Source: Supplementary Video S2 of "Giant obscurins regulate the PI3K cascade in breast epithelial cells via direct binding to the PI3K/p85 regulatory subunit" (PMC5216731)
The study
The authors use MCF10A cells, a non-tumorigenic human breast epithelial line, stably expressing shRNA against giant obscurins (very large cytoskeletal proteins), and test what PI3K signalling does in these cells, including in their growth, migration and invasion.

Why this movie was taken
It is part of the single-cell migration tests. All cells filmed are obscurin-knockdown, treated with either vehicle control (VC, DMSO) or 1 µM BKM120, a PI3K inhibitor. They were seeded in a PDMS device with collagen I-coated channels 10 µm tall, and migrate towards serum-containing medium used as chemoattractant; in the frames the serum side is presumably at the top, but no label says so. Phase contrast, no fluorescent marker. Four pairs of panels from left to right: channels 50, 20, 10 and 6 µm wide; in each pair VC is left and BKM120 right. Frames are 10.5 min apart; the printed clock runs from 00:00 to 13:49 (h:min). Scale bar 50 µm.

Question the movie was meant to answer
Does BKM120 change how obscurin-knockdown cells migrate through channels, and does this depend on channel width?

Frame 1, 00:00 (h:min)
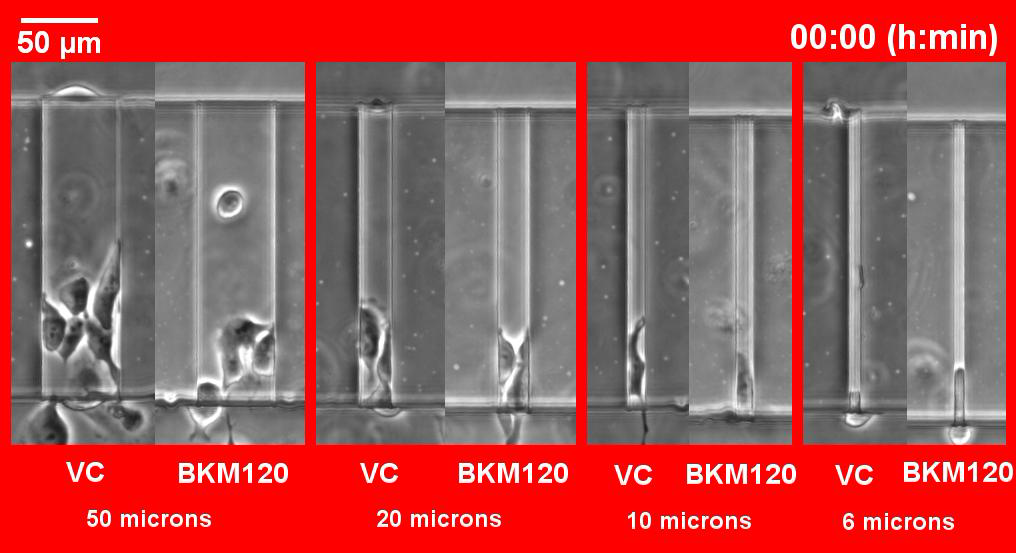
These obscurin-knockdown breast epithelial cells are entering collagen-coated channels from the seeding side, presumably drawn toward serum at the far end. Such cells typically crawl by polymerising actin at the front, gripping collagen through integrins and pulling up the rear with actomyosin. PI3K makes PIP3 at the membrane, which in many cells feeds Rac-driven protrusion and Akt signalling. Losing obscurin is reported to raise PI3K/Akt signalling (PMC13248768), so BKM120 tests whether motility depends on it; the same knockdown roughly halves RhoA activity and weakens contractility in MCF10A cells (PMC4226704), so all cells here probably start with softened pull. Channel width adds a second test: wide channels allow spreading and neighbour contact, while narrow ones force single file and squeeze the nucleus.

At this moment cells in both treatments are mostly still near the entrances. In the 50 µm control channel, several spread cells touch one another, and one sends a long tapered protrusion along the wall. The treated channel holds fewer cells near its entrance, plus a rounded, phase-bright cell farther in that is poorly attached or perhaps dividing. Cells in the 10 µm channels are already moulded into columns. Both 6 µm cells are partly inside with rounded rears outside: the treated one reaches about 30 µm in, the control barely 15 µm. Starting numbers and positions differ, so later displacement, not position, will be the fair comparison.

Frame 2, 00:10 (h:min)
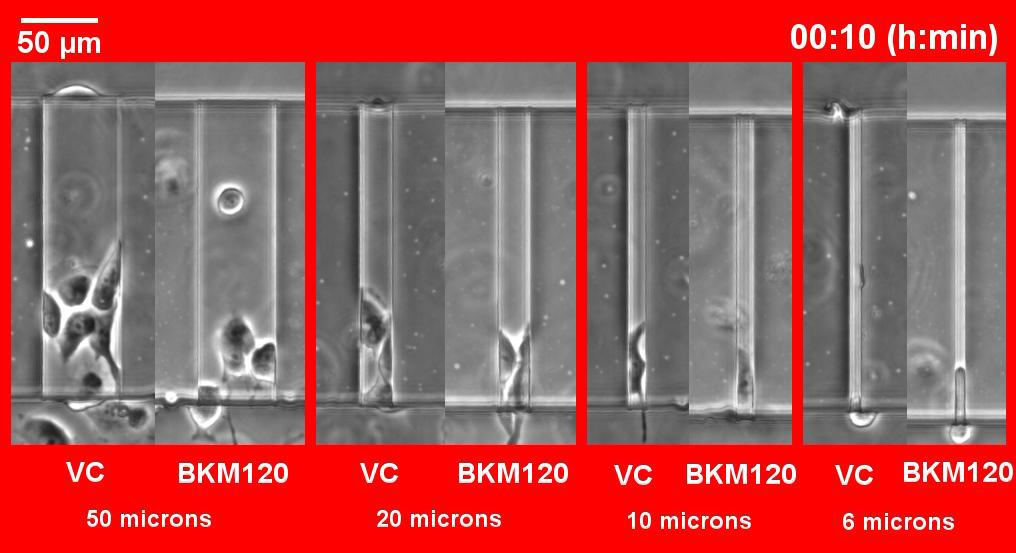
The control cells show two halves of crawling in different channels. In the 20 µm channel the leader's broad front advances by about 10 µm in ten minutes (near 1 µm/min) and its body follows, so front and rear move together. In the 50 µm channel cells mainly bring up their rears: the one with the long protrusion keeps its tip at the same place on the wall while its rear pulls forward by roughly 10 µm, so it shortens. This fits a held front adhesion with actomyosin contraction and rear release, though neither is visible here. Its neighbours shift a few micrometres and stay close together. The 6 µm control does the opposite of entering, drawing the short process it had inside back by about 5 µm, and the 10 µm control front also slips back slightly.

In the treated 50 µm channel, the leading body withdraws the arm it had extended across its neighbour to the wall and becomes compact, with almost no gain at its front; it now looks like two overlapping cells. Weaker PI3K-driven protrusion could explain this, but ordinary protrusion cycling could too. The isolated cell stays rounded, and the narrow-channel treated cells barely move. One interval is too short to show a drug or width effect.

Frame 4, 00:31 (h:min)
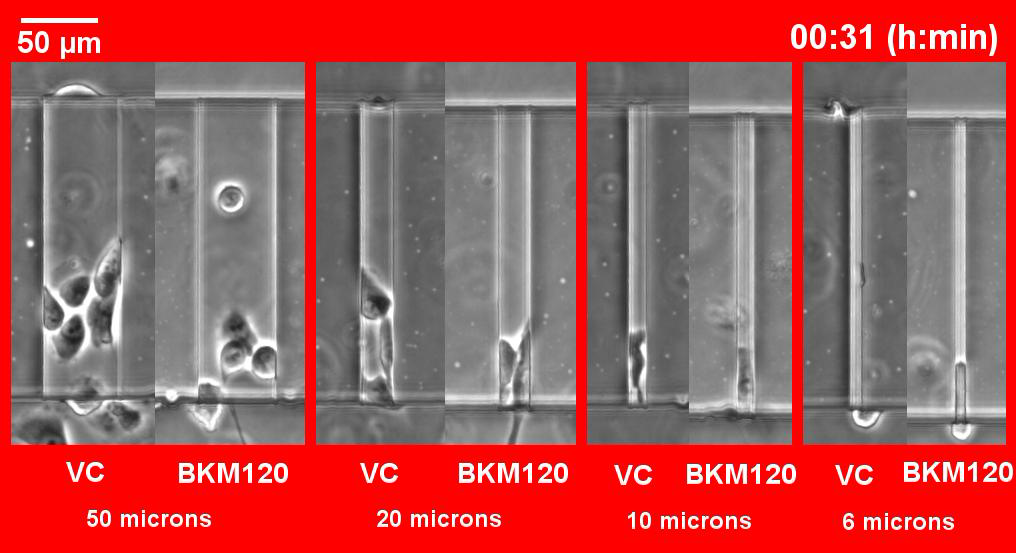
Control cells are now completing rear release, and in one channel travel is sustained. In the 20 µm control channel, the leading cell's front and body both move up by about 13 µm, separating from a follower that stays stretched down to a third cell at the entrance. Protrusion and rear retraction look coupled there, at roughly 0.6 µm/min. In the 50 µm control channel, a cell trailing a long tail along the wall pulls it in, mostly within the first 10 minutes, while the leader's tip hardly advances. The lowest cell withdraws to the entrance. The 10 µm control cell also loses its tail outside the channel without gaining at its front. Snapping adhesions under actomyosin tension probably explain these recoils. The 6 µm control finishes withdrawing its process, so it is now wholly outside: that first attempt at entry failed without any drug.

Treated cells remodel with little net advance; the 6 µm cell gains perhaps 3 µm. The leading treated mass at 50 µm now separates clearly into two cells, with no mitotic rounding seen beforehand, so they were probably overlapping. One fast control cell cannot establish a drug effect.

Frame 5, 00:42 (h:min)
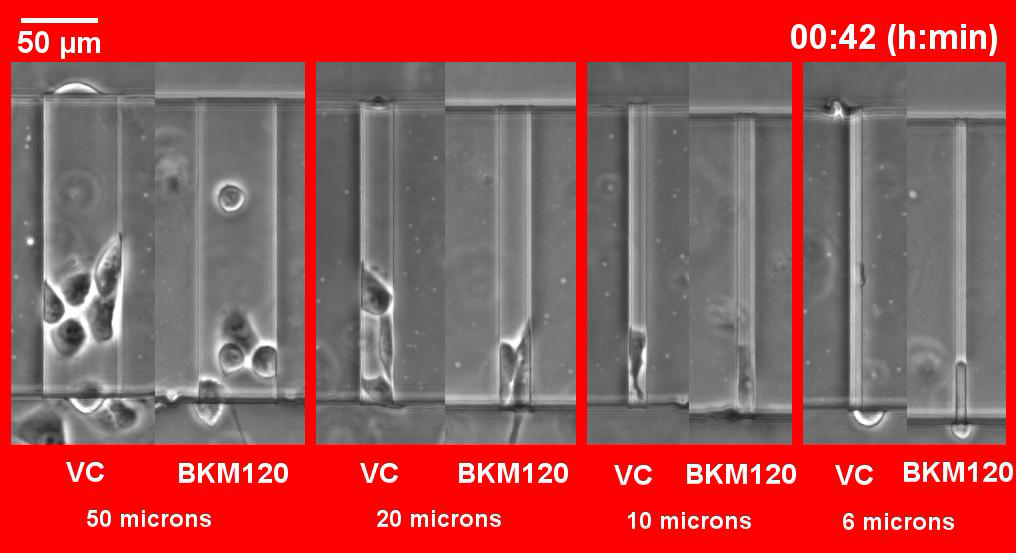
The cells mostly pause over this interval, gripping and reshaping with little net travel. The fast 20 µm control cell does not sustain its run: after allowing for a slight shift of the field, its front has barely advanced, and the follower remains stretched behind it. Its earlier 0.6 µm/min was therefore a burst, as expected if protrusion and adhesion turnover alternate. The 50 µm control cells also hold their leading tip on the wall while adjusting shape within the group. In the 10 µm control, the rear narrows toward the entrance without a clear gain at the front, perhaps because it is still adhering.

Under BKM120, the cell straddling the 50 µm entrance shortens the tapered rear it leaves outside by a few micrometres, so some rear retraction still works; its darker look reports nothing about the cell, because illumination dips across the treated panels in this frame. Treated fronts in 10 and 6 µm channels stay essentially put. Because controls also stall, this pause gives no evidence of drug inhibition.

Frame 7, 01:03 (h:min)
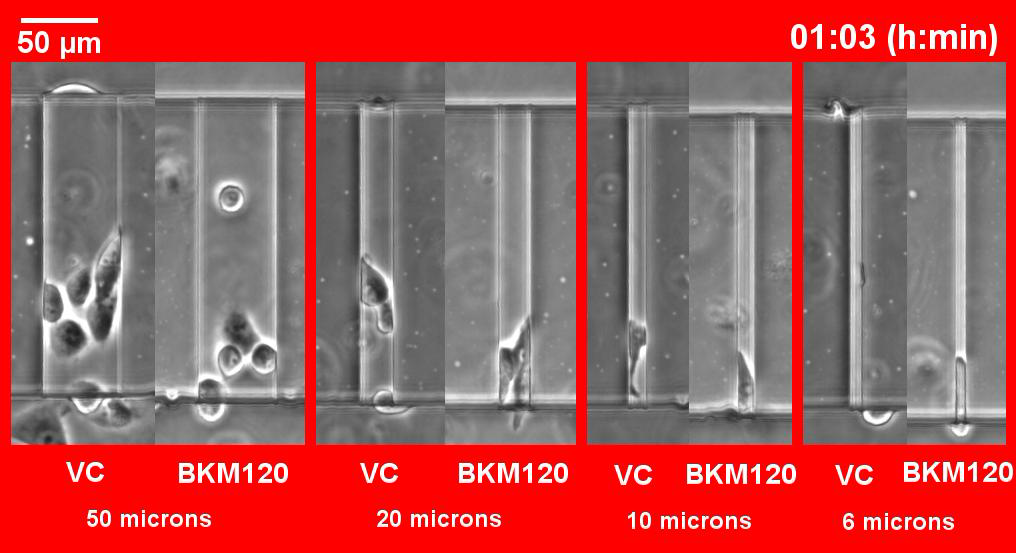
Cells in both treatments are now releasing stored rear tension. In the 20 µm control channel, the follower lets go near the entrance within the first 10 minutes and shortens up behind the leader, while the third cell rounds up and backs into the opening. Opposite recoil suggests that their shared contact or nearby adhesions were carrying actomyosin tension. The leader then elongates, its tip gaining about 5 µm by 01:03. The 50 µm control leader also gains a few micrometres along the wall as the cell below aligns with it, end to end.

Under BKM120, the 20 µm cells shorten their long tail outside the channel and advance their front by a few micrometres, so reduced PI3K signalling abolishes neither protrusion nor retraction. The treated 10 µm cell instead peels off one wall into a wedge, its tip slipping back slightly. The treated 50 µm cluster stays put. Responses remain too mixed to separate drug from width.

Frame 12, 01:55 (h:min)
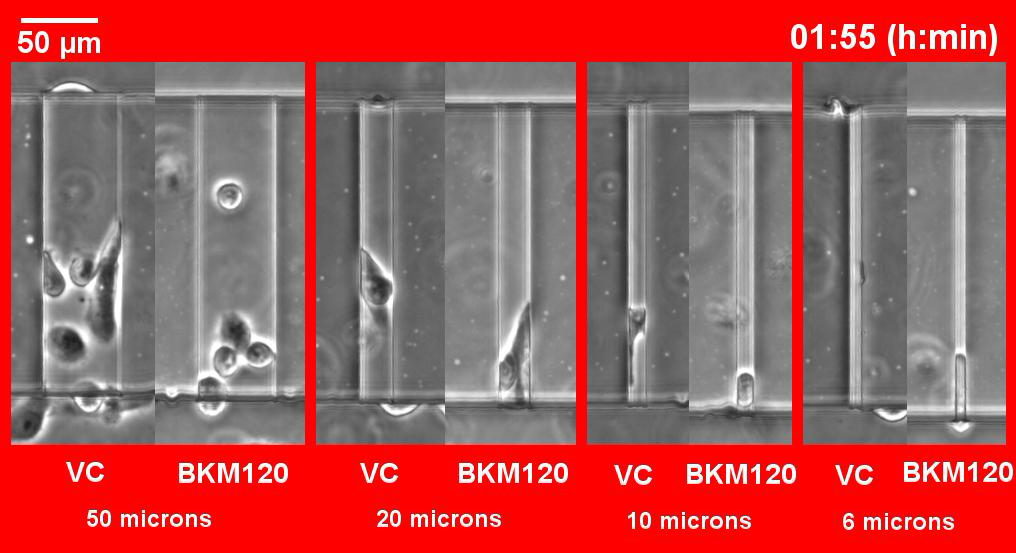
Control cells at 50 µm are polarising individually and loosening their group. The cell against the wall opposite the leader changes from a rounded form to a teardrop: its tip advances nearly 20 µm, mostly after 01:24, and its rear follows. The wall probably guides its protrusion. The leader advances its tip while its rear stays put, and the lowest cell lags, widening the gap. The 10 µm control moves up a few micrometres at both front and rear.

Under BKM120, the 20 µm leader extends about 8 µm along the wall and the tail outside disappears, so directed protrusion survives. The 10 µm cell instead withdraws its wedge by roughly 15 µm, largely by 01:24, and stays a compact plug, suggesting front adhesion failed against contractility. The treated 50 µm cluster and the 6 µm cell hardly advance. The isolated treated cell has stayed round for nearly two hours, making poor attachment likelier than normal mitosis. Controls now look more motile at 50 µm, but the few cells and unequal starts prevent a firm drug comparison.

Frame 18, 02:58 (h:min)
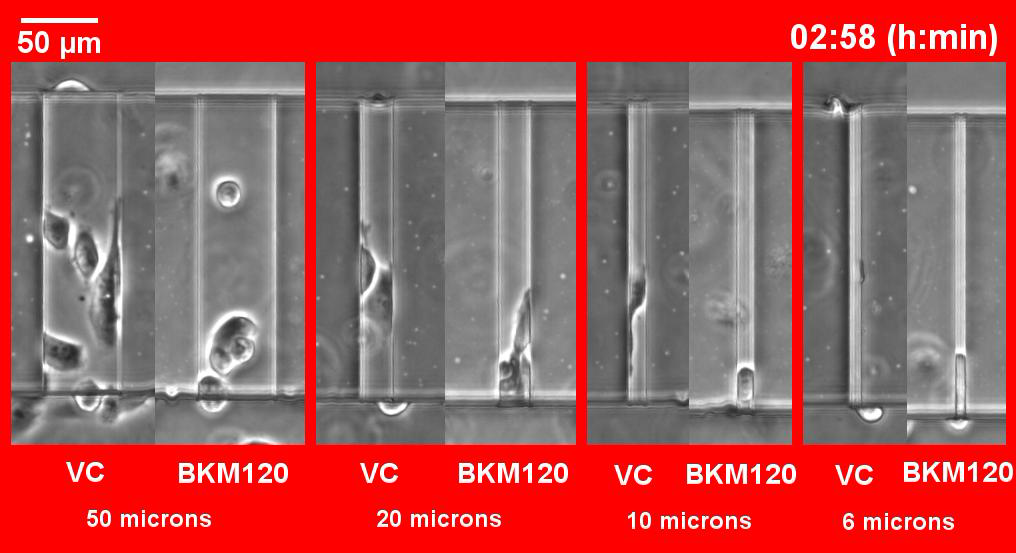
Control cells are now turning wall contact into sustained travel. In the 50 µm control channel, the teardrop cell climbs its wall by about 25 µm, front and rear together, mostly after 02:27. Its central neighbour elongates and follows, and the leader stretches its tip about 10 µm while its rear holds. The lowest cell anchors sideways to a wall instead of advancing. At 20 µm, the control leader extends along one wall while its follower appears to come up beside it on the other; at 10 µm, the control front gains roughly 25 µm, ending that cell's long stall.

The treated 50 µm cells draw together: the upper one spreads over its two neighbours until the trio is a compact cluster that does not advance. Cell–cell adhesion, probably cadherin-based, may be winning over collagen traction. The treated 20 µm tip still gains about 6 µm, but the 10 and 6 µm cells remain plugs. Slower migration under BKM120 is now a stronger reading, though still from few cells. The 6 µm control channel shows no clear migrating cell, so that width lacks a comparison.

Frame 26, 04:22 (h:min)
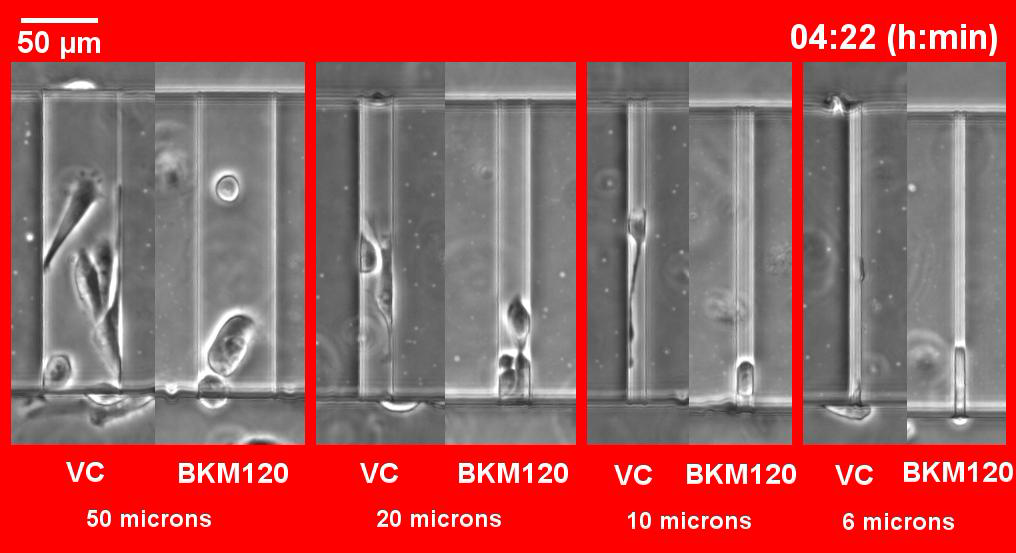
Control cells are now extending their fronts much faster than they free their rears, so they stretch as they advance. At 10 µm the control front climbs 35-40 µm fairly steadily (roughly 0.4 µm/min) with a broad leading edge spanning the channel, drawing out a long, thin tail that probably stays stuck to collagen and swells at one point. At 50 µm the teardrop cell leaves wall guidance: by 03:30 it swings its front into the open channel, then gains some 20 µm behind a ruffling edge while its tail stays on the wall. Not all gain. The column on the opposite wall comes apart into two cells: the lower slides its rear back about 20 µm toward the entrance while a thin process stays gripping the wall far ahead, and the upper lies in the open beside the central neighbour. The lowest cell lets go and rounds up. The 20 µm control process extends, then swings off its wall and draws back, while the body behind it gathers in its rear. A cell at the 6 µm control entrance flattens and pushes a short process inside.

Under BKM120, the 50 µm cluster and the narrow-channel plugs gain almost nothing. The 20 µm leader pulls its tip off the wall and contracts into a spindle, still tethered to the cells behind. Retraction persists while sustained protrusion is lacking, consistent with weaker PI3K-driven front extension.

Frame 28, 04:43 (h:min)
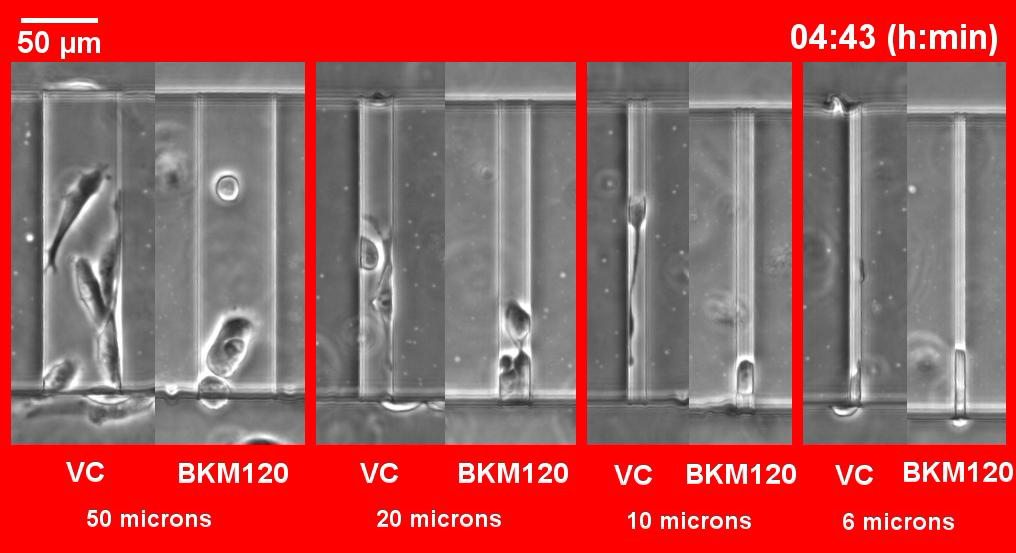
A control cell is now squeezing into the 6 µm channel. The cell that was probing the entrance sends roughly 10-15 µm more of its body inside while the part outside shrinks, so material is moving inward, unlike the early attempt there that was withdrawn. Its nucleus, usually the hardest part to deform, cannot be resolved.

Other controls keep pushing their fronts ahead of anchored rears. At 10 µm the front gains about 8 µm, keeping its 0.4 µm/min pace while the tail barely follows. At 50 µm the former teardrop cell moves its front obliquely up toward the opposite wall, while its tail end forks and begins peeling off its own wall. On that opposite wall, the upper of the two separated cells swings back against the wall and joins the thin process already gripping it, whose tip slips back a few micrometres rather than extending. The lowest cell re-spreads after rounding. The 20 µm controls reshape without clear gain.

Under BKM120, the 20 µm spindle shortens and rounds, losing a few micrometres in front; the others hold still. Persistent protrusion remains the main contrast.

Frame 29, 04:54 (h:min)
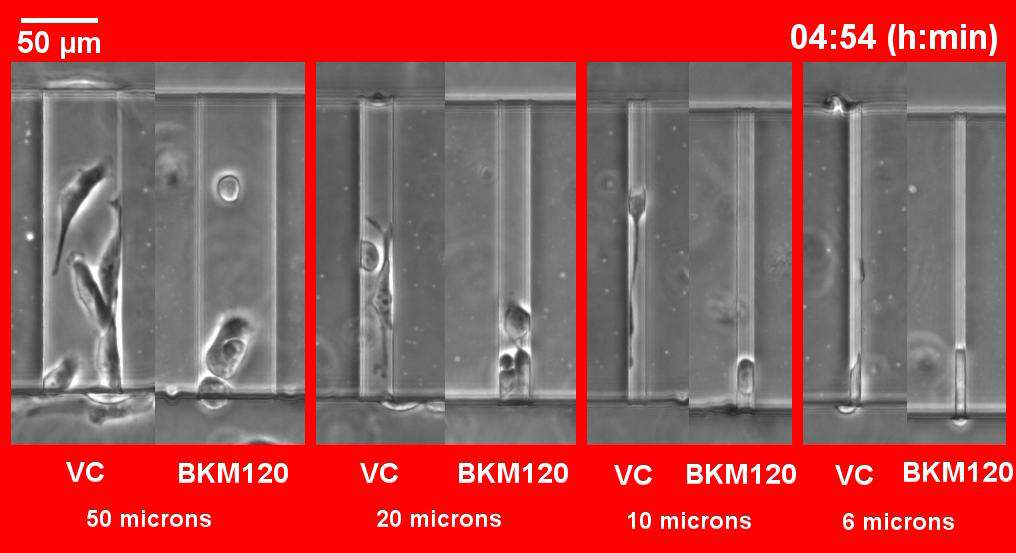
Control cells are now finishing some of the tail release that had lagged behind their advancing fronts. At 50 µm, the former teardrop cell frees its forked tail from the wall and gathers it into a single taper, while its front gains about 5 µm obliquely. Adhesion loss under actomyosin tension probably did this, leaving the cell free to cross the open channel. Behind it, the process along the opposite wall hooks at its end and draws back about 5 µm as the cell body it belongs to thickens against the wall, and the lowest cell sends a new protrusion up its wall.

At 10 µm the front gains roughly 5 µm while the tail end stays put, so that cell still stretches. In the 6 µm control, the thin leading tip gains about 4 µm and the broader body behind it slightly more, so cytoplasm is filling the space the tip opened. The 20 µm controls reshape without net travel.

Under BKM120 the cluster and narrow-channel plugs hold position. The 6 µm plug stays still while its control advances, but this is one cell per treatment.

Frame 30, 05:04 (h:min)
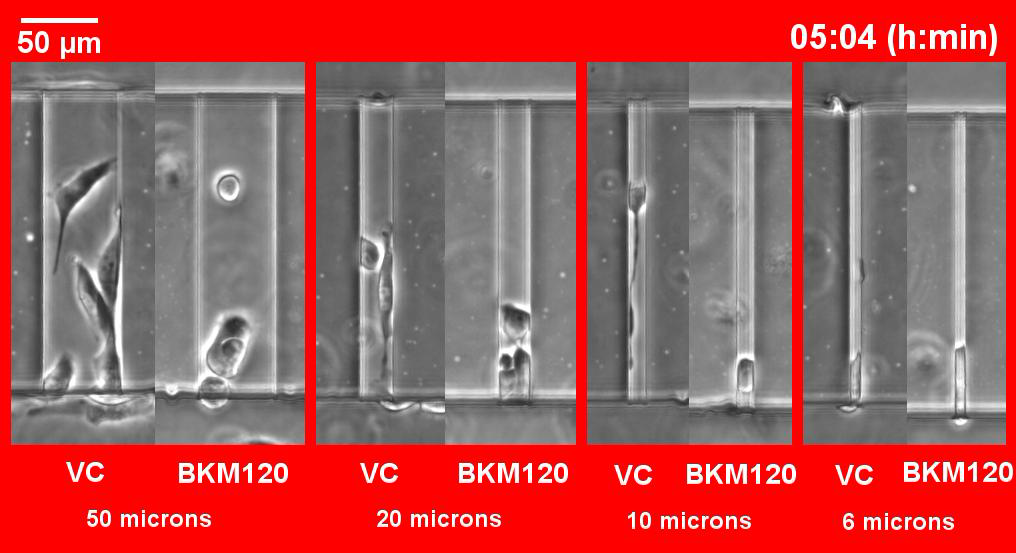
Control cells are now reorganising their fronts more than gaining distance. In the 6 µm channel the body's blunt shoulder advances about 5 µm while the thin tip barely moves, so the front fills more of the channel width; cytoplasm is probably pushing into space the tip had already opened. At 50 µm the crossing cell extends a narrow point almost to the opposite wall and becomes angular, with its tail end still in place. This suggests tension between separate adhesions, so shedding the fork did not free its rear completely. At 20 µm the oblique process above the rounded cell withdraws, and the cell on the other wall straightens along it. The 10 µm control front gains only about 3 µm.

Under BKM120, the 20 µm leader spreads from a rounded form into a broad front spanning the channel, without advancing. Spreading therefore remains possible; what is missing is its conversion into travel. The treated 10 and 6 µm cells adjust their edges within a couple of micrometres, effectively stationary.

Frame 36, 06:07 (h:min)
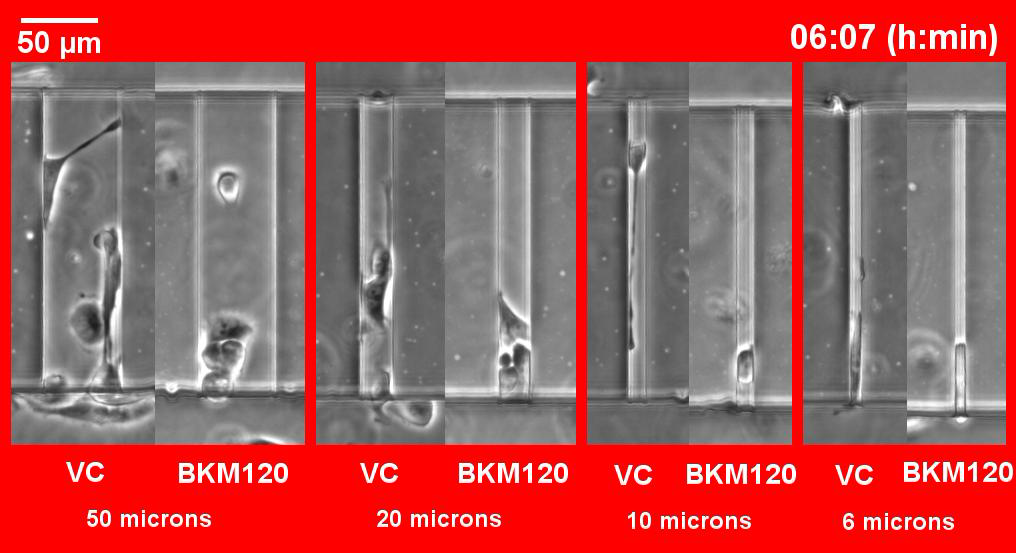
Control cells are now turning anchored stretching into travel, most clearly where confinement leaves one direction open. The 10 µm front climbs about 25 µm, still near 0.4 µm/min, and its tail finally follows by roughly 10 µm. The 6 µm cell lengthens about 25 µm along the channel and draws in most of its outside rear. At 20 µm a fine process reaches some 25 µm farther up one wall, then the rear lets go near the entrance and recoils into the paired bodies.

At 50 µm adhesions compete. The crossing cell grips both walls and sheds its old tail by about 05:36. Its body settles back on its original wall, while one thin arm climbs the opposite wall by about 20 µm. Below, the leader's tip retracts into a knob and two neighbours round up, so control movement is not uniform.

Under BKM120, the 10 µm plug advances about 6 µm with front and rear together, so a compact treated cell can still translocate, only slowly (under 0.1 µm/min on average here). The 20 µm leader pushes a wedge along one wall. The cluster ruffles and spreads without advancing, and the 6 µm cell stays put. Motility looks reduced rather than abolished.

